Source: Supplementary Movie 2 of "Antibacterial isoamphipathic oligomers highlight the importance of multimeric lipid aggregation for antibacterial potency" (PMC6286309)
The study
The authors compare two synthetic antibacterial oligomers (oligothioetheramides), "Meta" and "Para". They are isomers with the same length, positive charge and hydrophobicity, differing in the substitution of a central benzyl group, and were known from earlier work to differ in antibacterial potency. The authors test how each interacts with membranes.

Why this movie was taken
It shows Para at 5 µM placed on an artificial membrane; a companion movie shows Meta at the same dose. There are no cells: the sample is a flat supported lipid bilayer on poly-L-lysine-coated glass, with a lipid mix imitating the Staphylococcus aureus membrane. The lipids carry a low amount of octadecyl rhodamine (R18), so brightness reports labelled lipid; the oligomer is unlabelled. Scratches were made on the bilayers to help find focus. Single greyscale panel, time-lapse fluorescence microscopy, 20x objective, room temperature. The clock at upper left gives oligomer exposure time (min:s); it is absent in the first frame and reads 05:13 in the last. Scale bar 100 µm.

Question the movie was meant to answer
Does the labelled bilayer change during exposure to Para, and if so how, where and when?

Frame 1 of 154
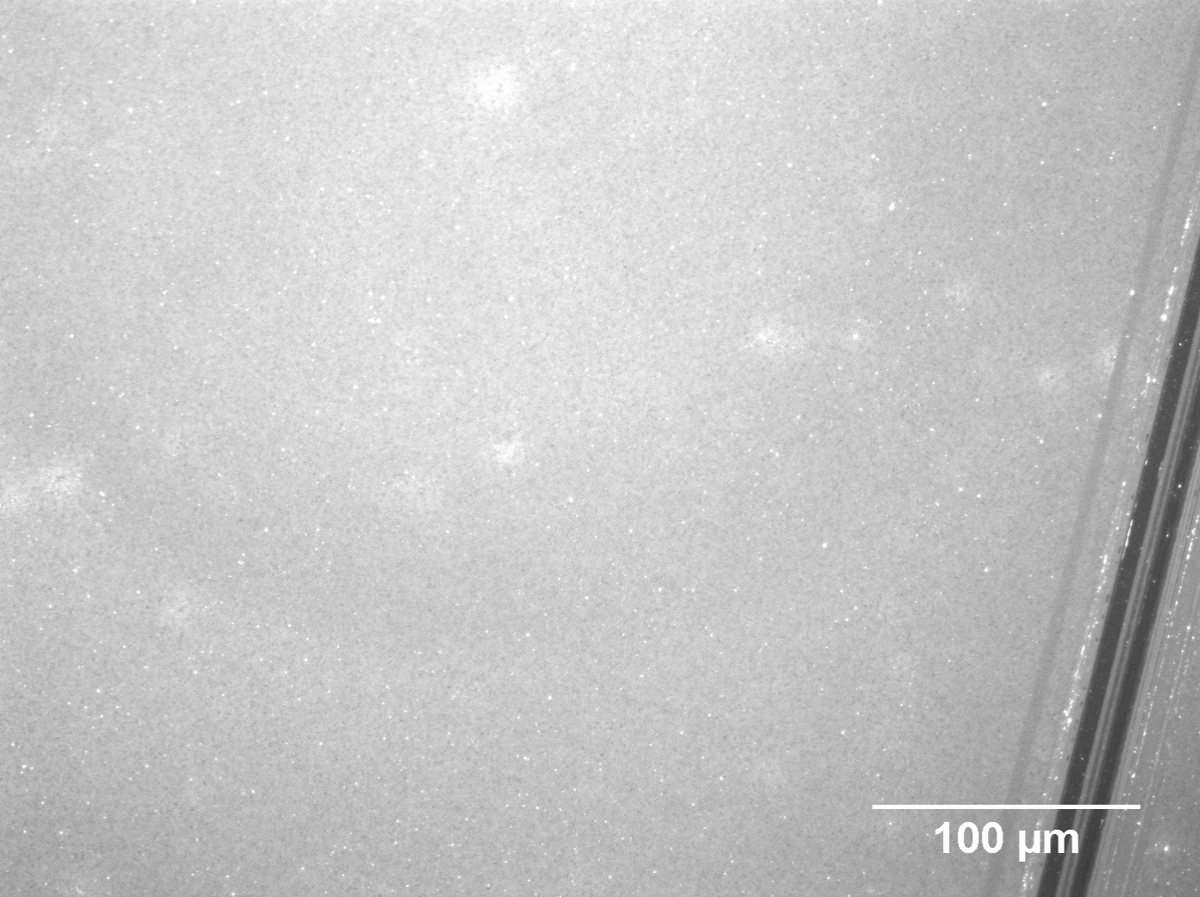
The supported bilayer is intact and at rest: a two-leaflet sheet of S. aureus-like lipids lying on poly-L-lysine-coated glass, with R18 among the lipids reporting where membrane is present. In the bacterium such a membrane is rich in anionic lipids, mainly phosphatidylglycerol and cardiolipin, whose charge draws in cationic, amphiphilic antibacterials. Here there are no proteins, cell wall or metabolism, so any response to Para must come from the lipids themselves: they could thin, form pores, bud or tubulate, cluster, or leave the glass. Para is unlabelled and will be seen only through what it does to the lipid.

R18 fills the sheet almost evenly, with no large holes or domains, so the membrane looks continuous at this resolution. The scattered puncta are probably unfused vesicles or small lipid aggregates, and the few hazy patches probably thicker lipid deposits. The scratch has stripped lipid from the glass in dark tracks, leaving thin strips of membrane between them and debris along the rims, while a fainter parallel track suggests partial removal. These free edges are sharp, so lipid is not visibly spreading back onto the bare glass. With no exposure clock yet, this is probably the baseline before Para acts.

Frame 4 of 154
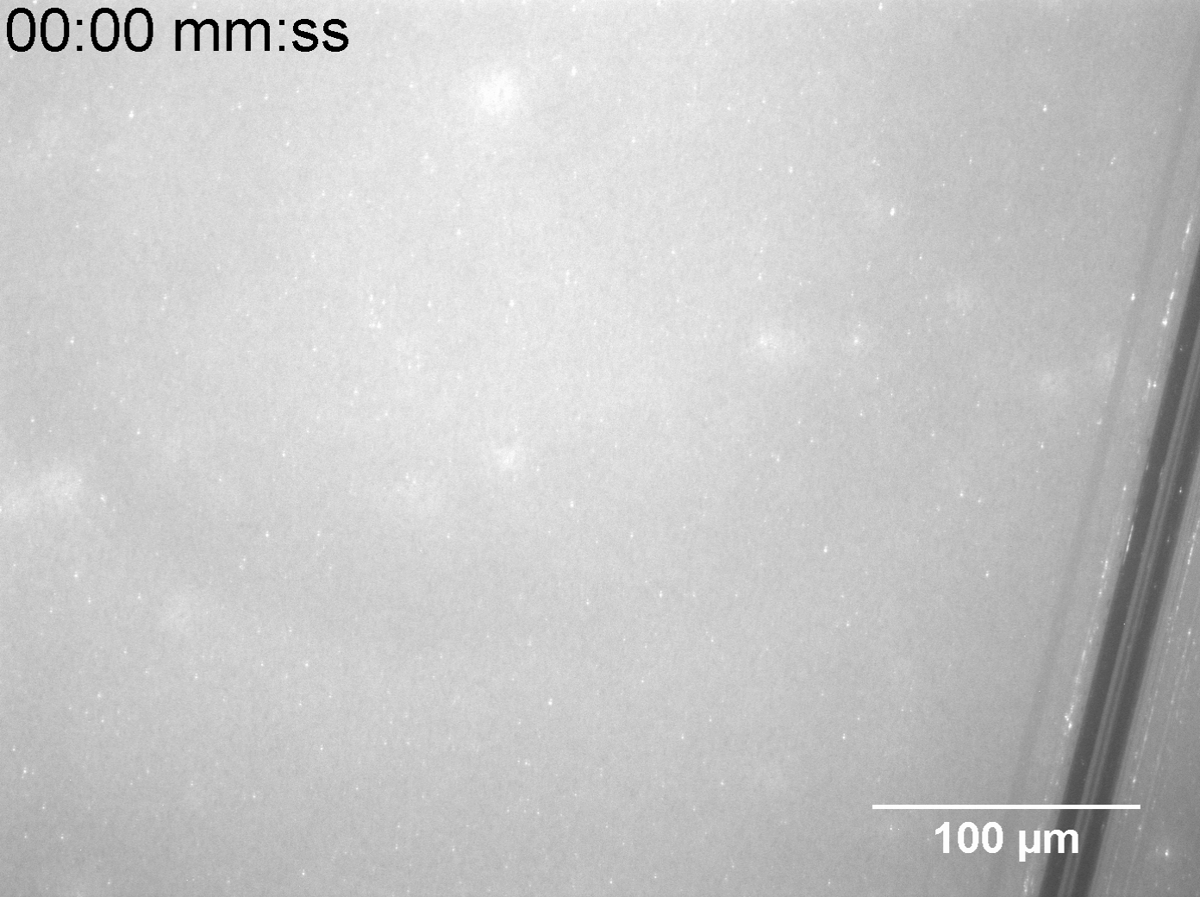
The bilayer has not yet responded: the exposure clock now starts at 00:00, so Para is only just being added, and the preceding frames confirm that the untreated membrane was stable. R18 still fills the sheet continuously, with no holes, tubules or new aggregates. The lipid deposits and brighter puncta keep their places relative to one another, and the scratch edges have neither retreated nor spread. The fine grain and faintest puncta fade all at once across the whole sheet as the puncta smear in one direction, which points to movement and slight defocus, probably from adding the solution, rather than vesicles fusing or lipid leaving.

At this moment Para would still be mixing and diffusing to the surface. Its first step is probably electrostatic binding to the anionic headgroups, which R18 need not reveal until the lipid itself rearranges.

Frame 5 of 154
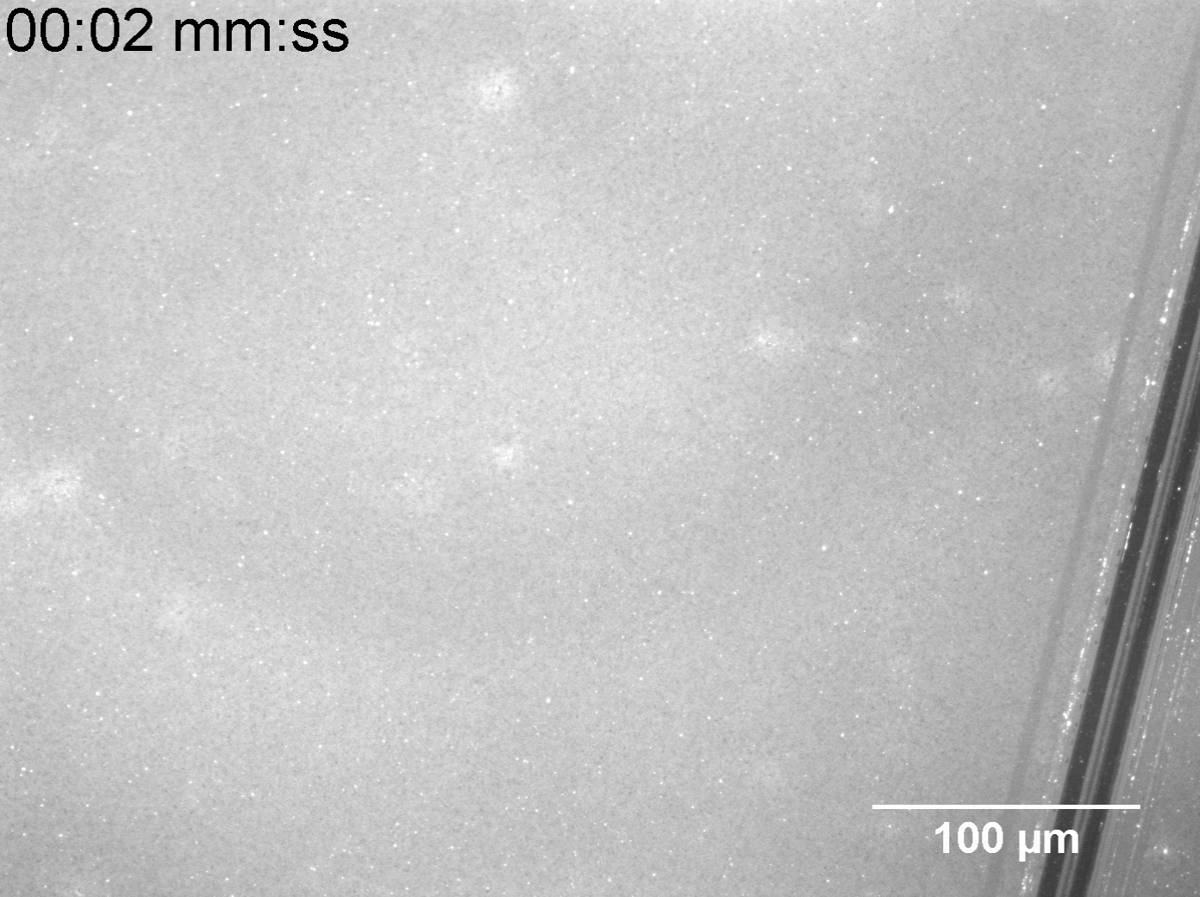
Two seconds into exposure, the bilayer still shows no response to Para. The fine grain and faint puncta reappear together across the whole sheet, and the brighter puncta and hazy lipid deposits keep their places. This supports the earlier reading that they had only blurred when the solution was added: a burst of new vesicles or aggregates would be unlikely to appear everywhere at once while the scratch debris sharpened in step.

R18 still fills the sheet without resolvable holes or tubules, and the membrane edges along the scratch have neither retreated nor spread, so the lipid has not visibly left the glass or been remodelled. Para may already be reaching the anionic headgroups, but delivery through the solution is probably still incomplete. Binding, or defects smaller than the 20x objective resolves, could be under way without changing the R18 pattern.

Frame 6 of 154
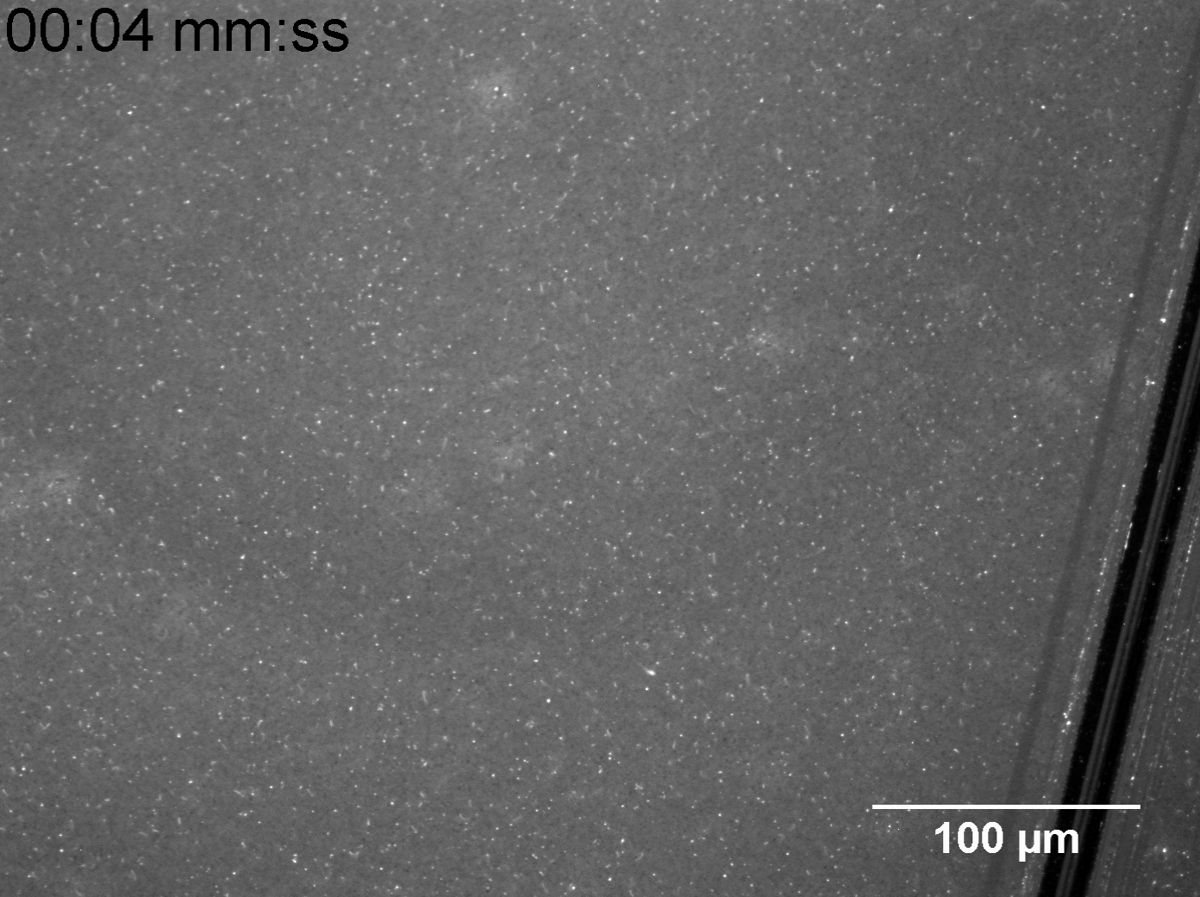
The bilayer has begun to respond to Para: within about two seconds, lipid is gathering into many small, bright structures across the sheet. Besides new puncta there are short, sometimes curved threads pointing in different directions, unlike the one-way smear seen when solution was added, and the scratch debris is no sharper than before. Refocusing is therefore an unlikely explanation. They are probably buds and short tubules rising from the membrane, since folded bilayer packs more R18 into each spot. The free edges along the scratch also look finely beaded, so membrane there may be protruding too.

Para probably binds the anionic headgroups and wedges into the exposed leaflet, expanding it relative to the leaflet facing the glass; the sheet, held by its support, could relieve that mismatch by curving outward. The near-simultaneous onset suggests Para reached the whole field quickly. The overall dimming includes the bare glass, so it is probably display rescaling and cannot be read as lipid loss; no holes are resolved.

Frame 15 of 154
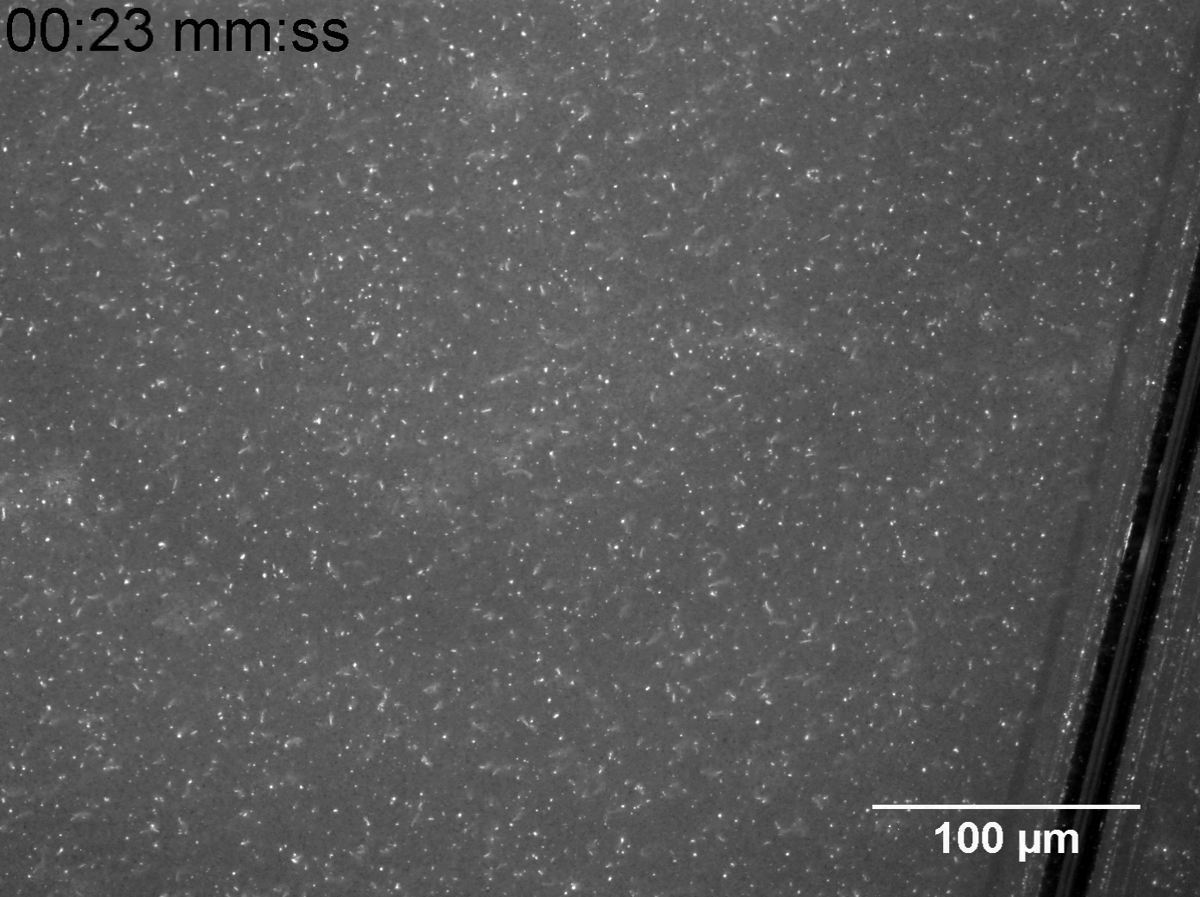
Para is now driving lipid out of the flat sheet into longer structures. Over about 19 seconds, many dots and short threads become more numerous and extend into curved, separate filaments, the longest roughly 10 µm. Most of this growth comes in the first ten seconds, then slows. This strengthens the tubule reading: filaments that lengthen and bend independently are hard to explain by focus. Continued Para insertion into the exposed leaflet probably supplies the excess area, while fluid lipid flows from the surrounding sheet into each tube; slower growth may mean Para uptake or spare lipid is becoming limiting. The sheet between tubules stays continuous, with no resolved holes.

Along the scratch, a bright spot appears at 6 seconds on the thin membrane strip and then spreads lengthwise as it dims. Probably a vesicle or lipid fragment fused there and its R18 diffused away, so this membrane is fluid. The faint parallel track grows less distinct, perhaps as lipid spreads into it, but the wide bare tracks remain open.

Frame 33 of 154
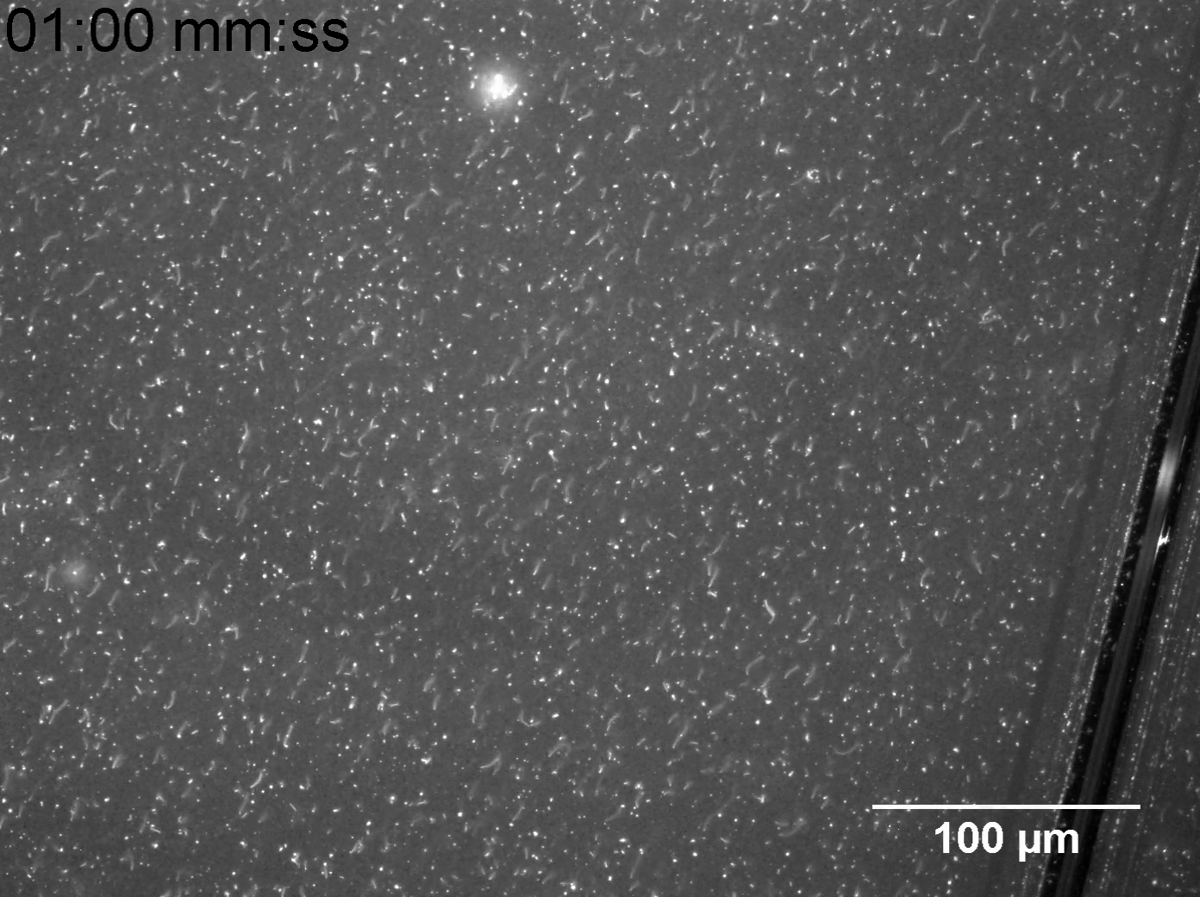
Para keeps pulling membrane out of the sheet. Threads go on multiplying, brightening and lengthening through most of this interval and level off only near 01:00, when the longest reach about 15–20 µm. The earlier slowing was therefore not exhaustion of Para or spare lipid. Many tubules come to lie along a shared slanting direction while still bending separately. That fits tubes anchored at the base with the rest free in the liquid, perhaps combed by gentle flow. The sheet between them stays continuous, without resolved holes.

At one of the hazy deposits lipid pours into the sheet: a compact bright spot flashes at 00:35, spreads outward as it dims, then is renewed from about 00:48 to 00:56. A second spot flashes at 00:56 elsewhere and becomes a soft halo within four seconds. Vesicles or lipid masses are probably fusing with the bilayer and releasing R18, which then diffuses laterally. On the membrane strip in the scratch, a bright spot present by 00:37 spreads lengthwise in the same way, while a neighbouring one stays compact, probably attached but unfused. The bare tracks are still mostly dark, but lipid begins to creep inward from their edges, which turn ragged.

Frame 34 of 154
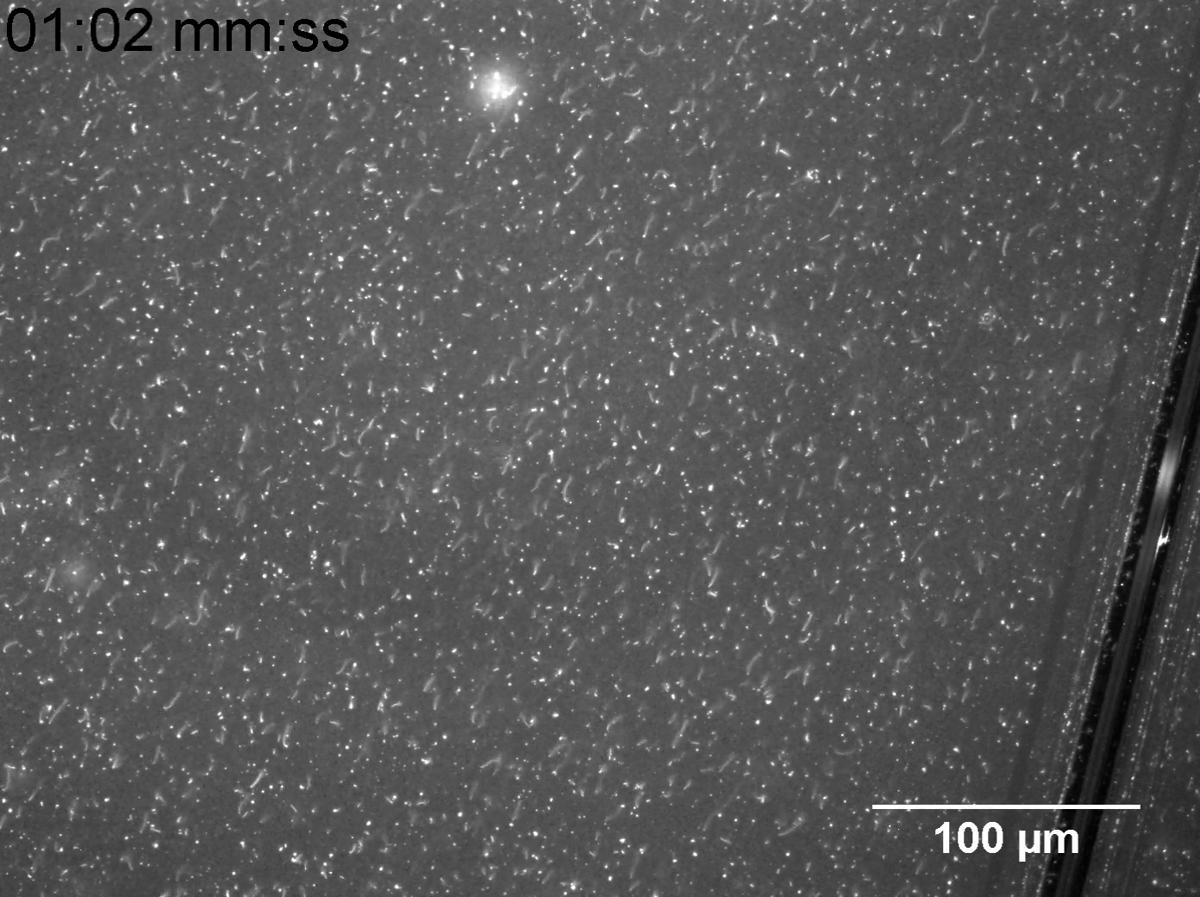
The tubules hold their extent over these two seconds but keep moving: many threads bend or swing to a new shape while staying at the same site, and most compact puncta keep their positions. This supports tubes of fluid membrane tethered to the sheet at one end, with the rest free in the liquid, where thermal motion or slight flow probably bends them. Rigid deposits stuck along the glass should not flex this way.

Near the scratch, a thin, faint, straight thread about 13 µm long becomes visible where only a blur lay before. The tube probably swung down into the focal plane, perhaps because its free end touched the sheet, so this does not establish further growth.

The sheet stays continuous, with no resolved holes. The large lipid mass and the newer halo both widen and dim slightly, as expected if released R18 is diffusing through fluid membrane, while the strip and the tracks barely change. The membrane has therefore probably reached a plateau in which tubes persist and fluctuate, though two seconds is too short to exclude gradual lipid uptake into them.

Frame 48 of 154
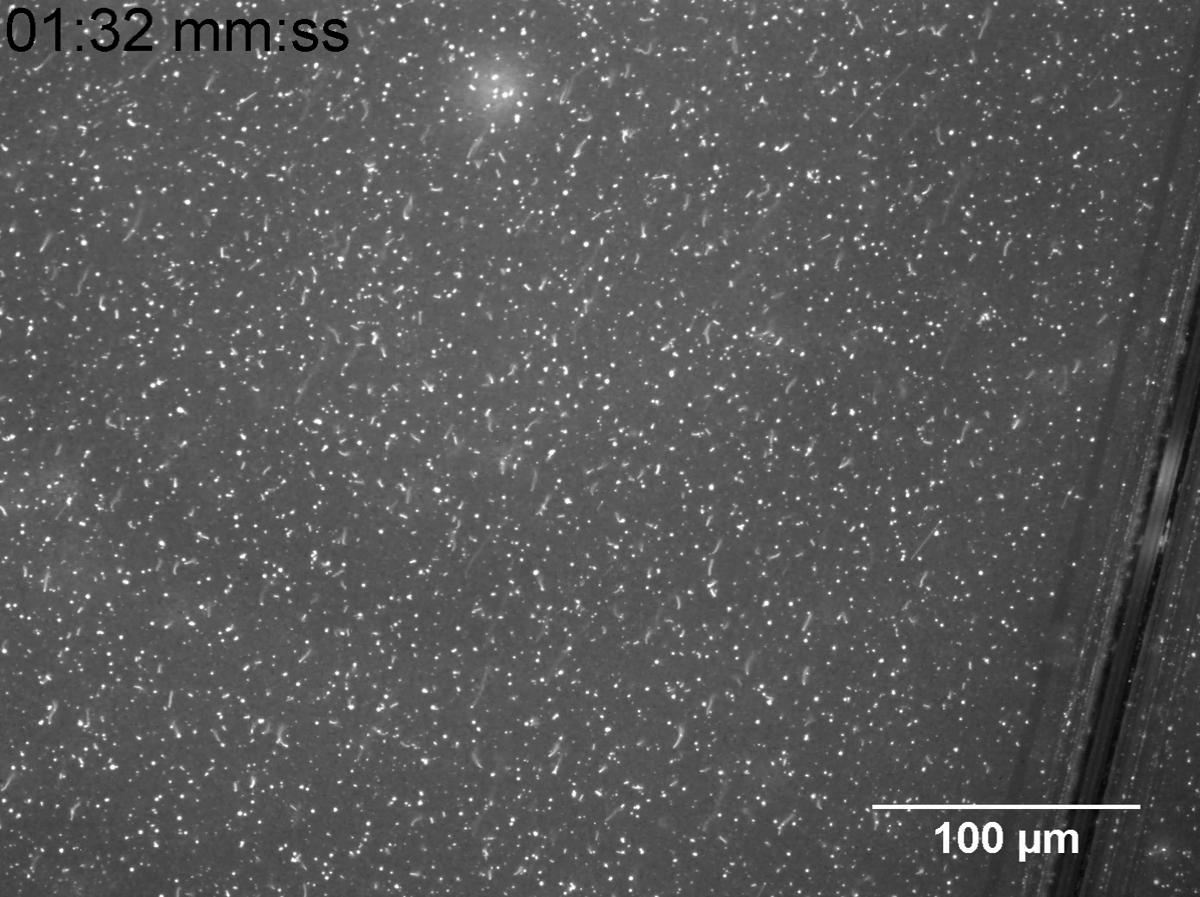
The tubules are now giving way to compact structures. Over 30 seconds, threads become fewer and shorter while round, bright puncta come to dominate, so the plateau I inferred at 01:02 was brief. Tubes probably retract, coil or round up into buds or vesicles. Para crossing to the inner leaflet could relax the mismatch that favoured thin cylinders, or more bound Para could make lipid clump. The brighter puncta suggest much of the lipid stays in them rather than returning to the sheet. Defocus alone is unlikely, because the straight thread near the scratch stays sharp and in place, perhaps pinned at both ends.

The large lipid mass spreads outward through the sheet: its glow fades and widens at roughly 0.6 µm²/s, uncovering puncta that were there before the flash. Labelled lipid is therefore still laterally mobile, somewhat below the 2–3 µm²/s measured in another supported bilayer [PMC4704007]. On the scratch strip, the compact spot dims and spreads lengthwise by 01:32, probably fusing late. Both bare tracks become greyer, most of all the one nearest the main sheet, suggesting fluid lipid is creeping onto the glass. The sheet still shows no resolved holes.

